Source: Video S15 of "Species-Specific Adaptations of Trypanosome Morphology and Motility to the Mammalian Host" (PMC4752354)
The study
The authors compare how four livestock-infecting African trypanosomes (T. vivax, T. brucei, T. evansi, T. congolense) move, using high-speed microscopy of fresh, undiluted wet blood films from infected animals. Trypanosomes are single cells with one flagellum attached along the body; its tip is at the anterior end, its base near the posterior end.

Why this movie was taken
It is one of a set used for single-cell, single-beat analysis. It shows T. congolense strain KETRI 3827 from an infected sheep, in sheep blood; other movies show parasites in mouse blood. Single panel, greyscale light microscopy, no fluorescent marker. White lines were added by the authors: each marks the position of the cell's posterior end at the start of a successive flagellar beat. Blood cells are also present in the film. A pale disc at upper right is not explained. Recorded at 500 frames per second (2 ms apart); playback speed is not stated and the file contains repeated frames. Scale bar 10 µm.

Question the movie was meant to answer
How do the flagellum and body of this parasite move in sheep blood, how often does the flagellum beat, and how does the cell's position change with each beat?

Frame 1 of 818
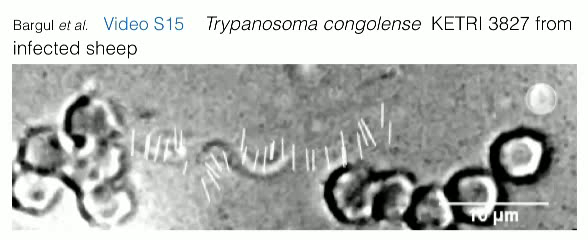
The system is a single *T. congolense* cell swimming in the plasma between sheep red blood cells. Its one flagellum runs from a base near the posterior end to the anterior tip, attached along the body. Dynein motors slide the axoneme's microtubules to make bends, and because the flagellum is attached, those bends deform the whole cell. In bloodstream *T. brucei*, waves that start at the tip and run toward the base pull the cell forward, tip first, while waves running the other way drive it backward or reorient it [PMC3499580]. At this scale viscosity stops the cell from coasting, so every step has to be paid for by a beat. The experiment asks how often the flagellum beats and how far each beat carries the cell.

Here the slender front of the parasite is bent into an S, with one crest and one trough, while its thicker, fainter rear lies among the first of the authors' marks. The whole cell spans about 14 µm and lies in open plasma between two groups of red cells. Wave direction and swimming direction cannot be told from one frame. The authors' beat marks are all drawn from the start and span about 23 µm, bunched in places and spread in others, which suggests uneven progress per beat. The red cells, about 5–6 µm across, are clumped and could act as obstacles or footholds.

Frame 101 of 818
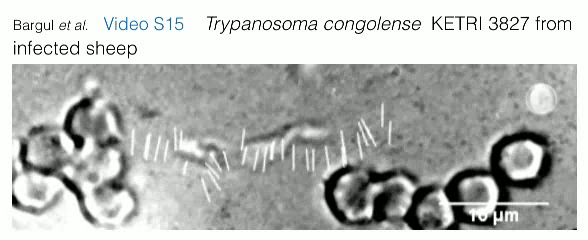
The parasite is swimming slender end first toward the right-hand red cells, and its flagellum is sending bends from that leading tip back toward the thick rear. A trough forms just behind the tip, travels about 4–5 µm rearward in small successive steps, and flattens where it meets the thick posterior, while the next crest rises behind the tip. This tip-to-base direction is the one that pulls other trypanosomes forward, so the leading end is most probably the anterior flagellar tip. The tip hooks up and reaches out again about four times here, so the cell probably makes about four beats.

The slim front does most of the bending and the trailing half swings less, as expected if a thicker body resists the axoneme. The tip loses ground during each hook but finishes about 3 µm ahead, and the rear follows by a similar amount. Progress is therefore net forward with back-and-forth within beats, as expected when viscosity prevents coasting. The middle of the body fades at times, probably because it bends or rolls out of focus.

No red cell is visibly pushed aside; they only creep by a few tenths of a micrometre, so the cell is probably pushing mainly on plasma.

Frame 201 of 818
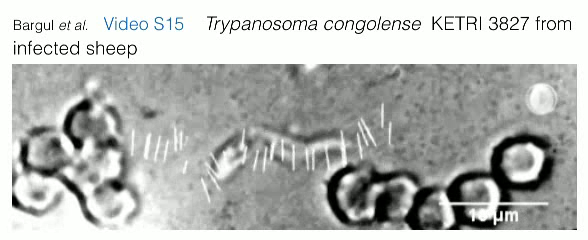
The flagellum keeps passing bends from tip to base, and one of them folds the whole parasite almost into a U. The tip hooks steeply up while the rear also kinks up, with a deep trough between them; the trough then moves rearward and flattens as the tip reaches forward again. A crest next forms near the leading end and moves back step by step to join the thick posterior. The tip hooks about four times in all, so this is probably about four beats.

The folding first draws the rear forward by 2–3 µm; most of that is lost again when the body straightens, so it was a change of shape more than travel. The posterior, which had risen with the fold, then swings several µm down to the off-line cluster of beat marks as the body arches. By the end the rear is about 3 µm ahead and the tip about 2 µm ahead, so the cell has shortened end to end and its two ends do not advance equally within a beat. The posterior brightens as it swings, so the cell may also be rolling, as forward-swimming *T. brucei* does by about 50° per beat [PMC3499580].

The tip dips to the edge of the nearest red cell, where contact is uncertain. That cell shows only the slow creep it had before, with no sign of a push. Beats per second cannot be read here because repeated frames obscure timing.

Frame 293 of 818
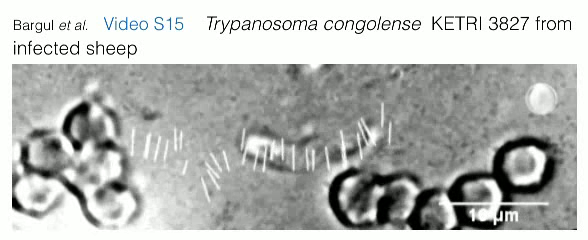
The parasite moves on past the nearest red cell as the flagellum keeps sending tip-to-base bends through its body. The tip and thick rear each finish about 3 µm farther along, and the rear swings back about 3 µm to rejoin the main line. The earlier sideways drop was therefore a temporary excursion, not a lasting turn.

A sharp trough in the front half moves back until it lies near the rear, while a new crest follows it from behind the tip; the steps between are small enough to follow the same bend. The tip pulls back, reaches forward, fades, then reaches forward again in almost the same shape, less than 1 µm farther on. That repeat is about one beat later, so it shows how small the net gain of a beat can be without coasting. The fade may be the body rolling or bending out of focus.

By the end one broad bend curves the whole cell and the posterior turns bright. The tip clears the nearest red cell, which creeps by only about 0.3 µm, no faster than the surrounding slow drift, so plasma alone probably supplies enough resistance for propulsion here.

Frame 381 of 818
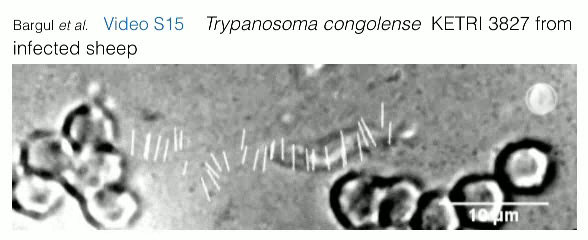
The parasite keeps swimming tip first beside the row of red cells, and its flagellum again bends the entire body. The posterior hooks upward by several µm while the middle forms a deep trough that moves rearward, and then the body nearly straightens. The tip next bends down to the upper edge of the red-cell row and springs back up. A new crest rises just behind it and moves back along the body by about 2 µm, with the trough behind it ending closer to the rear: a tip-to-base wave.

Tip and rear each finish about 3 µm ahead. The tip makes much of its gain early and the rear catches up later, as expected when a bending body straightens out. The rear passes roughly four of the authors' beat marks, so each beat probably gains about 0.7 µm, a small fraction of body length; the marks partly hide the rear, making this approximate.

Although the tip meets or overlies the edge of a red cell, that cell is not knocked aside; it only continues its creep of about 0.3 µm. Contact is therefore possible here, but there is no sign of strong pushing. The bright posterior dims, probably as it rolls or changes focus.

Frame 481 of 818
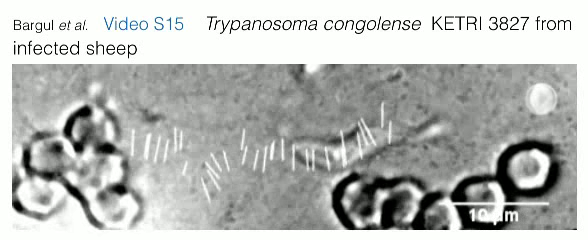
The flagellum keeps beating steadily, and the parasite moves on tip first beside the red cells. The slim front repeatedly hooks up and away from the red cells, then reaches forward again. These two postures alternate three times, while the rear passes roughly two or three of the authors' beat marks. Each alternation can be followed as one continuous hook and release, so each is probably one beat, and the beats here take slightly longer than before. Repeated frames still prevent conversion to beats per second.

During the sharpest hook the tip loses about 2 µm, then swings forward by more than 3 µm. Much of this is bending and straightening, since over the whole interval the tip gains only about 3 µm and the rear about 2 µm. Each trough that forms behind the tip moves back to mid-body and then toward the rear as the front straightens. That is a tip-to-base wave, the direction expected for forward swimming. The nearest red cells show no jerk during the large swings beside them, only a slow creep of about 0.3 µm, so drag against plasma still seems sufficient.

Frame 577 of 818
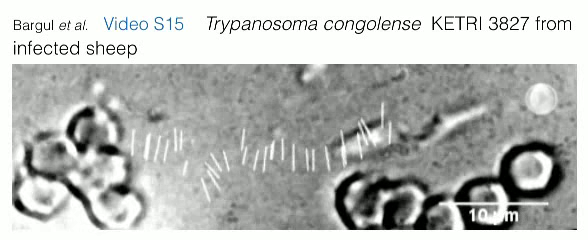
The parasite's flagellum keeps drawing it forward, and its body now tilts away from the red cells. Tip and rear each gain about 3.5 µm, and the front finishes farther from the red-cell row, in line with the climbing posterior marks ahead. The rear passes roughly three or four marks, giving about 1 µm per beat, somewhat more than the earlier 0.7 µm estimate, though both are rough.

Bending is strongest in the slim front. A crest that forms near the tip moves farther back as a trough forms ahead of it; the tip later swings steeply up, bends down and reaches forward again. Successive bends can be followed rearward, so the waves run tip to base. The thick rear stays comparatively straight, probably because its broader body and the microtubule corset known beneath trypanosome membranes resist bending.

Both red-cell groups shift together by about 0.2–0.3 µm, which suggests drift of the film, not pushing by the parasite. No red cell is seen to deflect the parasite, so uneven bending to the two sides could produce the tilt, although the rear lies close enough to the row that a light touch cannot be excluded.

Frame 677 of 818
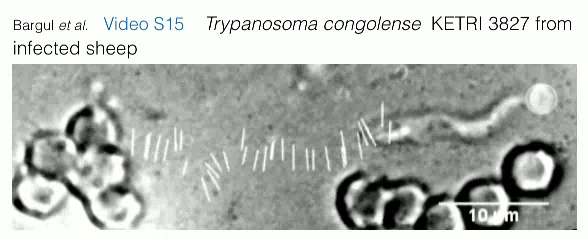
The flagellum keeps hauling the parasite forward, and the cell keeps its tilt despite a large swing of its front. The tip reaches ahead, the front half then arches over and dips about 4–5 µm toward the farthest red cell, and the tip recovers upward. It loses roughly 2–3 µm of its reach during this bend and regains it as the body nearly straightens. Tip and rear finish about 3 and 4 µm ahead. The rear moves more steadily, passing perhaps four to six marks, so about 0.7–1 µm per beat, as before.

The swing therefore seems to be part of the beat, not a turn. When the tip flicks up from the dip it leaves a trough behind it and then a crest, and that crest travels almost 4 µm rearward until it fades into the thick posterior. The wave thus runs tip to base. The rear tilts but stays fairly straight as the front curls, again suggesting a stiffer posterior.

The farthest red cell moves by barely 0.1 µm as the tip swings close, giving no sign of pushing. The tip ends at the pale disc, a play symbol laid over the picture, so this is not evidence of contact.

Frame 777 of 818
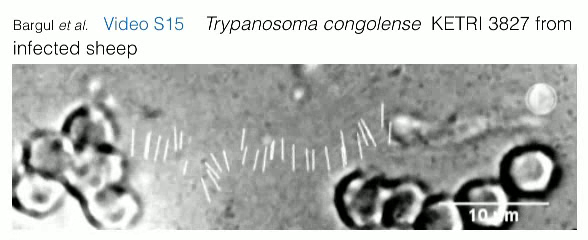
The flagellum makes about four more beats, but the parasite gains only about 1.5 µm at its rear and slightly more at its tip, less than half its previous step, while the tilted body levels out. The tip alternates between raised and level postures, each time gaining little; in the steepest hook it is drawn back, and it then reaches forward as the body straightens. The trough left by that hook moves from the front half progressively nearer the rear, so the waves still run tip to base. The weak gain is therefore not explained by a visible reversal of the beat; bending out of the focal plane, rolling or weaker bends are possible.

The rear has reached the last of the authors' marks. Roughly 30 marks span about 23 µm, so the net gain averages about 0.75–0.8 µm per beat, around a twentieth of body length. Most of each beat's motion therefore goes into reversible bending.

The body ends faint and its posterior bright and blunt, probably because the cell rolls or leaves focus. The upward tilt has gone, so it may have been partly a passing body posture. The red cells show no displacement attributable to the parasite.

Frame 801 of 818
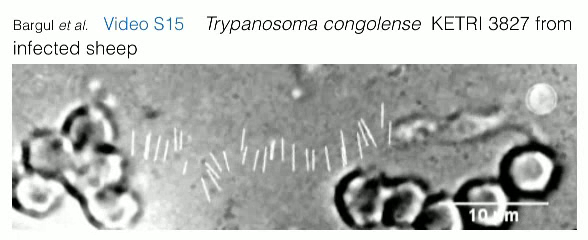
The parasite completes about one flagellar beat here, and the wave again runs clearly from tip to base. A crest appears in the front half and shifts steadily rearward by about 3 µm, while the crest ahead of it in the sequence fades into the thick posterior. The rear crest moves more slowly, perhaps because the stiffer, thicker posterior resists bending.

By the end a crest lies almost where one began, so a beat lasts about 25 file frames. That agrees with roughly 30 marks over the movie. If frames were only repeated and never dropped, 2 ms per frame gives a minimum of about 20 beats per second.

The rear barely advances (under about 0.5 µm), showing how little one beat can gain. The tip curls down beside the farthest red cell, perhaps touching it, but that cell does not move.

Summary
The parasite swims tip first through sheep plasma, drawn by bends that its attached flagellum passes back along the body. Dynein-driven sliding in the axoneme is the known source of such bends; viscosity stops coasting, so each gain costs a beat. From frame 1 to 201 the cell leaves the left red-cell group, folds almost into a U, and its rear then drops several µm sideways. By frame 293 the rear is back on the main line. From 293 to 577 it passes the right-hand red cells, its tip dipping to their edge once (about 339–349), the slim front hooking and reaching while the rear advances more steadily. The body then tilts away from them, and by 777 it levels out as progress slows. The picture freezes from about frame 799. The rear travels about 23 µm net, within at most 1.6 s if frames were repeated but never dropped, so at about 15 µm/s or more.

The right-hand red cells creep by about 1–1.6 µm overall and the left group by about half a micrometre. The farthest cell was already shifting before the parasite was near, so film drift is the likely main cause.

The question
The movie answers most of this. Movement is clearest: the flagellum bends the whole cell, most strongly in the front, and individual bends can be followed from tip to base throughout (for example frames 37–49, 149–161, 633–649 and 777–801). I saw no sustained reversal. Position per beat is answered fairly well, because about 30 marks give an average net gain of 0.75–0.8 µm, a twentieth of body length. The steps are uneven (about 1 µm in 577–677, about 0.4 µm in 677–777) and sometimes sideways (frames 101–293). Frequency is answered within limits: I count about 29 beats, one every 24–32 file frames and about 27 on average, so at least 18 per second on average if no frames were dropped. Repeated frames would raise this; motion between frames is uneven in a way that suggests a minority are repeats, which would put the rate probably in the low to mid twenties. For comparison, forward-swimming *T. brucei* beats at 18.3 ± 2.5 per second in pillar arrays [PMC3499580].

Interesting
1. The rear swings several µm up (about 109–133), down (about 177–201) and up again (about 297–317) without an obvious obstacle. Reversed beats are unlikely, since the bends still run tip to base. Body rolling could explain it: the two upward swings are about six or seven beats apart, and *T. brucei* turns once in 8 ± 2 beats [PMC3499580]. The excursions are clear; rolling is a guess. Three-dimensional imaging of the original recording would test it.

2. The posterior stays straighter than the front in several intervals, and the rear crest slows in 777–801, although the rear does hook strongly in the excursions above. A thicker body and the microtubule corset could damp the wave there. I am moderately sure of the pattern, but focus changes could exaggerate it. Curvature measured along many cells, and in cells with altered corsets, would test it.

3. The cell advances through open plasma without clear footing on red cells. Plasma drag may suffice, although the tip may touch red-cell edges briefly and hidden contact with the slide or coverslip is possible. I am fairly sure about open plasma, less so about the surfaces. Comparing distance per beat in cell-free plasma, at different chamber depths and red-cell densities, would test this; tracer beads would separate drift from flow made by the parasite.

